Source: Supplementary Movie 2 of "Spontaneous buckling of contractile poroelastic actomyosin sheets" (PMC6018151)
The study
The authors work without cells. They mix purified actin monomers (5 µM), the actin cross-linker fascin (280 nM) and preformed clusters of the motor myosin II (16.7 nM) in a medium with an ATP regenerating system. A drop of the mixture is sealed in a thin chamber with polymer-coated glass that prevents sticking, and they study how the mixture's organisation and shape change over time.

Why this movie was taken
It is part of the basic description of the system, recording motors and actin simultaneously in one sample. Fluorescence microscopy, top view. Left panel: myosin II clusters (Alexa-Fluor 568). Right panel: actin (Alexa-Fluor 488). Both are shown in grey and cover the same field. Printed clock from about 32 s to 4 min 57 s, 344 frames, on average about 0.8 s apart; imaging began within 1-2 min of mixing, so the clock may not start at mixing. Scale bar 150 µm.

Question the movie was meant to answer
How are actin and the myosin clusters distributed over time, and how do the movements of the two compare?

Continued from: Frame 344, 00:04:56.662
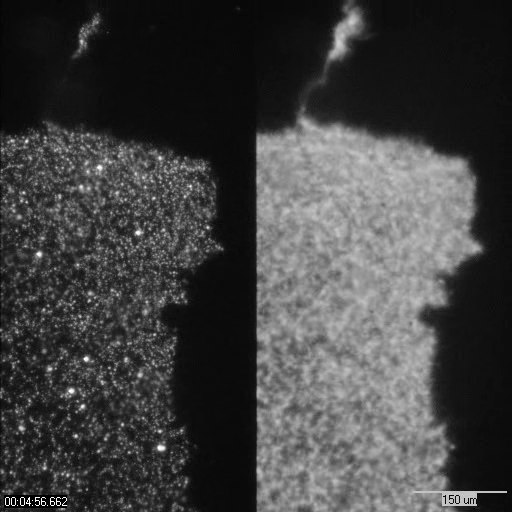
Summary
Actin polymerizes and fascin bundles it, while myosin II clusters bind several filaments and slide them, apparently turning many small contractions into whole-network shortening. At 0:32 myosin is scattered puncta and actin is nearly uniform. By 0:40-0:42 actin begins to rise weakly at motors; foci and streaks are clear by 1:11 and become a sparse mesh by 1:30. By 2:02 asters and long bundles are linked, and motors move with them. Contraction stays patchy until about 2:13, when the upper network starts to descend and then accelerates, at first shortening along one axis only. By 2:59 the sheet shortens along both axes and dense network streams in from several sides. From 3:06 a retracting edge enters view, reaching 20-29 µm/s, while area shrinks at a steady 3.4% per second. After an unrecorded 35 s, at what is probably another part of the edge, a compact gel with a tight rim and looser interior keeps shrinking: area loss falls from about 1.3% to 0.3% per second, and the margin slows from about 4 to 1.8 µm/s by 4:57. Rising resistance in compressed actin probably explains this, though falling motor activity or ATP remains possible.

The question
Mostly clearly. At first the distributions differ: discrete motors, most of them wandering, in nearly uniform actin (0:32). Actin then gathers at motors, weakly from about 0:40 and plainly by 1:11, and motors sit at nodes (1:30) and along bundles (2:02). By 2:30 the aster core and its motors shift by the same 33 µm, and by 2:59 an incoming node carries its cluster about 130 µm. After 3:50 both proteins fill the gel, denser at the rim, and their displacement fields match region by region to 4:57, without motors gathering at one core. So distribution and late co-movement are clear. Exactly when binding begins, and whether motors slip short distances along filaments, remain unresolved.

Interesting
1. The rim is denser than the interior. Between 4:14 and 4:57 it shortens by about 5%, against about 15% in the looser lower gel. Fluid may have drained first at the free edge. The density difference is fairly certain, the cause is not. Depth imaging and tracer beads inside the gel, with chamber height varied, would test it.

2. Far edges retract fastest and motors deeper in move less, while the fractional rate stays steady from 2:55 to 3:14. Shortening is therefore probably summed across the network, as in a light-activated actomyosin layer where boundary speed rises with the size of the contracting region [PMC5007339]. The gradient is well supported; whether motor activity is uniform is unknown. Map strain over the whole sheet, inactivate motors locally with light-inactivated blebbistatin or a caged inhibitor, and compare different sheet sizes.

3. A myosin-studded clump travels in on a tether carrying little visible myosin, and the tether shortens by about 10% (4:28-4:57). Motors may be reeling it in, or it may be tilting out of focus. Inward fluid is less likely, since beads outside another gel of this study stay put or drift slightly outward. Attachment looks likely, but tension is uncertain. Cut the tether with a laser: recoil would show tension, and an arrested clump would exclude flow.

